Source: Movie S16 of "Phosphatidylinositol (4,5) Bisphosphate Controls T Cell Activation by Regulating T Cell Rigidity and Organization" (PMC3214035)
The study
The authors film primary mouse T cells (5C.C7 TCR transgenic, primed in vitro) as they meet antigen presenting cells (APCs), here CH27 B cell lymphoma cells with 10 µM MCC agonist peptide. They change the amount or availability of PIP2 and test what this does to the T cells.

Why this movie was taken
It is an example of the knockdown condition. The T cells carry an shRNA against PIP5K γ, an enzyme that makes PIP2, and express the T cell receptor sensor TCRζ-GFP. Imaging is at 37°C, one time point every 20 s, played at 2 frames per second. The paper describes DIC images on top and, below, top-down maximum projections of GFP fluorescence in rainbow false colour (blue low, red high). The two frames checked show only a grey, DIC-like image, so the fluorescence panel may be missing from this file. No clock or scale bar is visible, and no label says which cell is which.

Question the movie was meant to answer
When a T cell with this knockdown meets an APC, how do the cells' contact and shape change over time, and, if fluorescence is visible, where is the receptor?

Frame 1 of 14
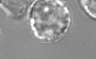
A T cell recognises an APC when its receptors bind agonist peptide on MHC, here MCC peptide displayed by CH27 B lymphoma cells. Normally, receptor signalling drives actin assembly and integrin adhesion, so the T cell spreads against the APC, flattens the contact and gathers receptors there. PIP2 in the inner plasma membrane supports several of these steps: phospholipase Cγ cleaves it to raise calcium and diacylglycerol, PI3K converts it to PIP3, and it helps regulate actin-binding and membrane–cortex linker proteins. PIP5K γ makes PIP2 from PI4P, so the knockdown asks whether a T cell with less of this enzyme can still form and hold a contact.

At the start, the central cell is nearly spherical with a granular interior, which suggests an evenly tensed cortex and no spreading toward a partner. It is probably the APC, given its size and roundness, but nothing labels it. A neighbour with a more angular outline lies against or very near its upper flank and could be the T cell. No broad, flattened interface is visible there, though both cells are cut off by the field edge. A third cell stands apart. With only DIC contrast, TCRζ-GFP cannot be located.

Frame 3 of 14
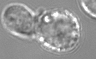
The T cell and its partner have gone from touching, or nearly touching, to a broadly joined couple within about 40 s, so reduced PIP5K γ does not stop this cell from coupling. The smaller, smoother cell, probably the T cell, flares against the larger granular one by the middle time point, then presents a flattened face spanning much of its width. Its far end, only now in view, is smoothly rounded, giving a blunt pear shape. The two also shift together while the distant third cell stays put, which fits adhesion rather than chance apposition.

The spreading probably reflects receptor-triggered actin assembly pushing the membrane outward, with LFA-1 binding ICAM-1 to hold it. Residual PIP5K γ or the α and β isoforms may supply enough PIP2. In mice lacking the γ90 splice form, CD4 T cells even adhere more strongly to ICAM-1 and form more couples (PMC4865508), so loss of this enzyme need not weaken contact. A faint rounded protrusion at the upper contact margin could be a T cell lamella or an APC bleb. The partner's changing rim contrast looks like refocusing, so I would not read it as cortical remodelling.

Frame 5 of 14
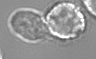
The couple holds while its geometry shifts: the T cell first keeps a broad face on the APC, then, within about 20 s, the APC swings around the T cell's front toward the distant third cell. Receptor and integrin bonds turn over, so a contact can slide or roll without letting go. The interface is now oblique, on one side of the T cell's front, and a faint thin projection at its lower margin follows the APC's underside, probably a T cell lamella.

The T cell is also somewhat longer toward the contact. Actin pushing at the front could do this, as could passive stretching of a soft cortex. PIP2 helps ERM proteins tie membrane to cortex, so the knockdown might make the cell more deformable, but this movie alone cannot show that. The APC's apparent shrinkage and brighter rim fit a focal or height change, and its vacuole-like inclusion probably left the focal plane too.

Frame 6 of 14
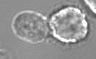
The couple probably holds while the T cell shortens slightly. Its far end draws in toward the APC while its front advances less, so most of the small lengthening noted before is undone within 20 s. The front is now a blunt, gently convex face with its own visible rim. A dark band lies between it and the APC, but the same fringe surrounds the APC's free edges, where it is darker and mostly wider than at the contact. It therefore fits the APC sitting at a different height from the focal plane, and does not show that the contact has opened.

Cortical tension would pull the cell back toward a sphere if actin pushing at the front weakened. Less PIP2 could favour this, but normal couples also fluctuate, and the change is under a tenth of the cell's length. The thin projection at the lower margin now appears as a small rounded body, perhaps a retracting lamella or a bleb.

The APC becomes more angular and looks little larger than the T cell, though its strong rim contrast limits both readings. Its granular interior still sets it apart from the smooth T cell, so I keep their identities.

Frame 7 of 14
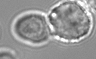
The couple is still joined, and the T cell and APC share a nearly straight interface across much of the T cell's front. The dark fringe has gone from around the whole APC as well as from the contact, so the band between the cells was an effect of height or focus. Only a small notch remains near the lower margin, where the separate rounded body is no longer distinct; it may have been reabsorbed or left focus.

Integrin bonds probably held the pair throughout, with actin pushing keeping the front flat. The T cell's far end has barely moved and its length is almost unchanged, so there is no sign that the couple was pulled tighter or that the T cell elongated.

The APC's roughly 20 s enlargement is too fast for growth and fits a height or focus change. Its larger profile and reappearing refractile inclusion, probably a vacuole, again favour its identity as the APC. It now also abuts the third cell, so crowding could help press the pair together.

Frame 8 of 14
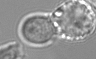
The couple stays attached and moves as a unit. The T cell's far end and most of its front advance by nearly the same distance, about a fifth of its length, and the APC's inclusion shifts the same way almost as far. The T cell therefore keeps its length while its flanks become more parallel, giving a bullet shape with a broad front against its partner. Integrin bonds probably transmit the movement between the two cells. The T cell crawling behind its partner, a push from neighbours or passive displacement could each drive it.

The upper flank now runs straight into the contact, whereas the lower edge stops short of the APC, with only a faint veil between them, perhaps a thin lamella. Contact therefore looks firmest along the upper and middle front. The interface's broken contrast probably reflects focus or uneven membrane apposition; receptor clusters cannot be inferred from it.

The APC's inclusion becomes lobed, through vacuole deformation, fusion or refocusing. A cell behind the T cell enters further, with an angular edge and a faint possible lamella, but it does not clearly touch the T cell.

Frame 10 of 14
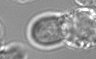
The T cell closes the last gap in its contact and now grips the APC across its whole front. Within the first 20 s its lower edge, which had stopped short of the APC, reaches it, probably through lamellar spreading driven by actin. By the next time point both flanks run straight into the APC, which has swung back in line with the T cell's long axis. The T cell is slightly broader but hardly longer, so it has widened its grip without stretching.

The crisp interface gives way to an irregular granular zone, which could mean interdigitated membranes or T cell lamellae overlapping the APC, though tilt or refocusing could also blur it. The APC's inclusion can no longer be followed. This knockdown cell thus retains enough spreading and adhesion to restore a broad contact.

The couple advances by about a quarter of the T cell's length, with the APC in front. The cell behind covers only about half that distance, and a new cell enters at right angles to the couple's path. Drift of the whole field therefore does not explain the movement, although local flow or crowding might.

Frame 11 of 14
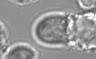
The T cell keeps its broad grip and now meets the APC along a nearly straight, sharply defined interface that spans its whole front. The irregular granular zone has resolved into a narrow band, so the interdigitation or overlapping lamellae I suggested may have been partly tilt or blur. Alternatively, thin lamellae may have been drawn back as the contact flattened. Actin pushing and integrin adhesion probably hold the front flat, while cortical tension keeps the far end rounded.

The T cell's length is essentially unchanged and its body only slightly narrower. It advances with the APC about as far as two neighbours move the same way, but a third moves across that path. Local passive displacement could therefore carry the couple, though the field as a whole does not share it. This contact persists without obvious stretching or detachment despite the knockdown, although DIC cannot show whether receptors are organised there.

The cell behind the T cell advances more than twice as far as the couple and shows an angular front, consistent with crawling, but a clear gap still separates it from the couple.

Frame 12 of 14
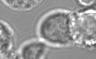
The T cell shortens and broadens against the APC, becoming a squat dome while its contact holds. Its far end advances about twice as far as its front, and the upper flank swells toward the interface. Rear actomyosin contraction could push the cell body forward while integrin bonds hold the front. Uniform drift cannot explain this shortening, and neighbouring cells now move in different directions.

The interface still spans the T cell's front, but the bright narrow band breaks into small granules on the APC side. Membrane ruffles or folds could produce this, as could refocusing; DIC cannot identify them as receptor clusters.

The trailing cell has closed its gap and now abuts the T cell's lower rear flank, where their bright rims merge. This supports crawling, and its push might add to the T cell's compression. Overlap at different heights remains possible, and touching alone does not show adhesion or antigen recognition. Despite the knockdown, the original couple remains intact.

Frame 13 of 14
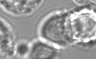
The T cell stays coupled, but a second cell now lies pressed along its side. The trailing cell has crawled forward along the T cell's lower flank, and what was a point of touching is now a long, straight shared border. The T cell's curved flank flattens there, as two soft cortices pressed together would, with or without adhesion. This makes simple overlap at different heights less likely. A small round body behind the trailing cell could be its uropod, a bleb or a separate fragment.

At the APC, the single interface becomes two roughly parallel edges with a pale zone between them. The APC also gains a heavier rim and a dark fringe on its free side, which fits a rise in height, so it probably now lies partly over the T cell's front. Another couple with the same knockdown shows two such outlines where the cells clearly overlap. The T cell's far end barely moves while its nearer front edge lies further back, so it looks shorter. Measured to the inner edge, its length is about the same as before, so true shortening is not shown. No clear gap opens, so the knockdown cell still holds its partner.

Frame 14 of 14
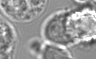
The T cell ends the movie still coupled, its visible part a squat dome with a nearly straight edge against the APC. A pale, streaked zone still lies beyond that edge, bounded by a fainter inner edge, and the APC keeps its heavy rim and dark fringe. The overlap therefore probably persists, and the T cell's hidden front may lie further forward, at the inner edge. The T cell's far end advances by about as much as some background cells shift, so active rear contraction need not explain it.

The trailing cell moves several times farther, sliding along the T cell's flank until its angular front nears the lower edge of the T cell–APC contact. This is probably active crawling, and sliding so freely argues against firm adhesion. The small round body keeps pace behind it, favouring a uropod or tethered bleb over a loose fragment.

Over roughly four minutes, this knockdown cell thus keeps a broad, fluctuating contact without lasting elongation or detachment. DIC cannot show whether its receptors organised normally, and a single couple is too little to judge a subtle shape defect.

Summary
A T cell that recognises peptide–MHC uses receptor signalling to drive actin spreading and integrin adhesion, flattening itself against the APC. PIP2 feeds these pathways, and the knockdown targets one enzyme that makes it. At 0 s the probable APC was round, with an angular neighbour, probably the T cell, touching or nearly touching it. By about 40 s the two were a couple with a broad contact. From 60 to 120 s the contact shifted without clearly opening; the dark band at 100 s belonged to a fringe around the whole APC and fits a height or focus change. At 140 s the T cell was bullet-shaped, with its lower margin stopping short of the APC, and by 180 s it gripped across its whole front. At 220 s it was slightly shorter and broader. At 240 and 260 s its visible part was shorter by roughly a quarter, but the APC probably overlapped its front, so little of that need be true shortening. Between 40 and 260 s the couple travelled a little more than one T cell length, APC leading; neighbours did not share one direction, so whole-field drift does not explain it. Late on, another cell crawled along the T cell's flank. The couple apparently stayed together to the end, probably because actin pushing and integrin adhesion persisted.

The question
The movie answers the question partly. The knockdown T cell couples with its APC within about 40 s (frames 1–3), and its contact shifts (frames 4–8), then broadens and holds (frames 9–14). Its shape goes from slightly elongated (frame 5) to bullet-like (frame 8) to a squat dome (frame 12), and then to apparent overlap with the APC (frames 13 and 14), without lasting elongation or clear detachment. Receptor location is not answered, because no TCRζ-GFP signal is visible. Cell identities are inferred, knockdown in this cell cannot be confirmed, and focus changes blur the interface. A control couple from the same study also flares as it couples, rounds up within about a minute and later slides around its APC, so these behaviours are not specific to the knockdown. With one couple per condition compared, the movie cannot show whether the knockdown altered shape or contact, only that it did not abolish coupling here.

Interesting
1. The T cell's lower contact margin lags behind its upper margin (frame 8) before sealing (frames 9 and 10). Local PIP2 or actin supply might limit spreading, or the APC may simply have tilted. Confidence is low. Three-dimensional imaging of F-actin and a PIP2 sensor in control and knockdown couples would test this.

2. A crawling cell slides along the T cell's flank and flattens it (frames 12–14). The coupled T cell may be soft enough to be reshaped by a neighbour. Contact and flattening are fairly certain; whether the push also affects the T cell–APC contact is not. Comparing isolated with crowded couples, and measuring cortical stiffness, would separate them.

3. The APC's rim turns heavy, with a dark outer fringe, in frames 5 and 6 and again in frames 13 and 14. A control couple and another knockdown couple show the same look around the time of coupling, so the change does not depend on the knockdown. The APC may be lifted as the T cell pulls or spreads beneath it, though a focus shift alone could produce it. Confidence is low. Three-dimensional imaging of membrane-labelled couples, with and without peptide, would show whether the APC rises and whether this depends on antigen.

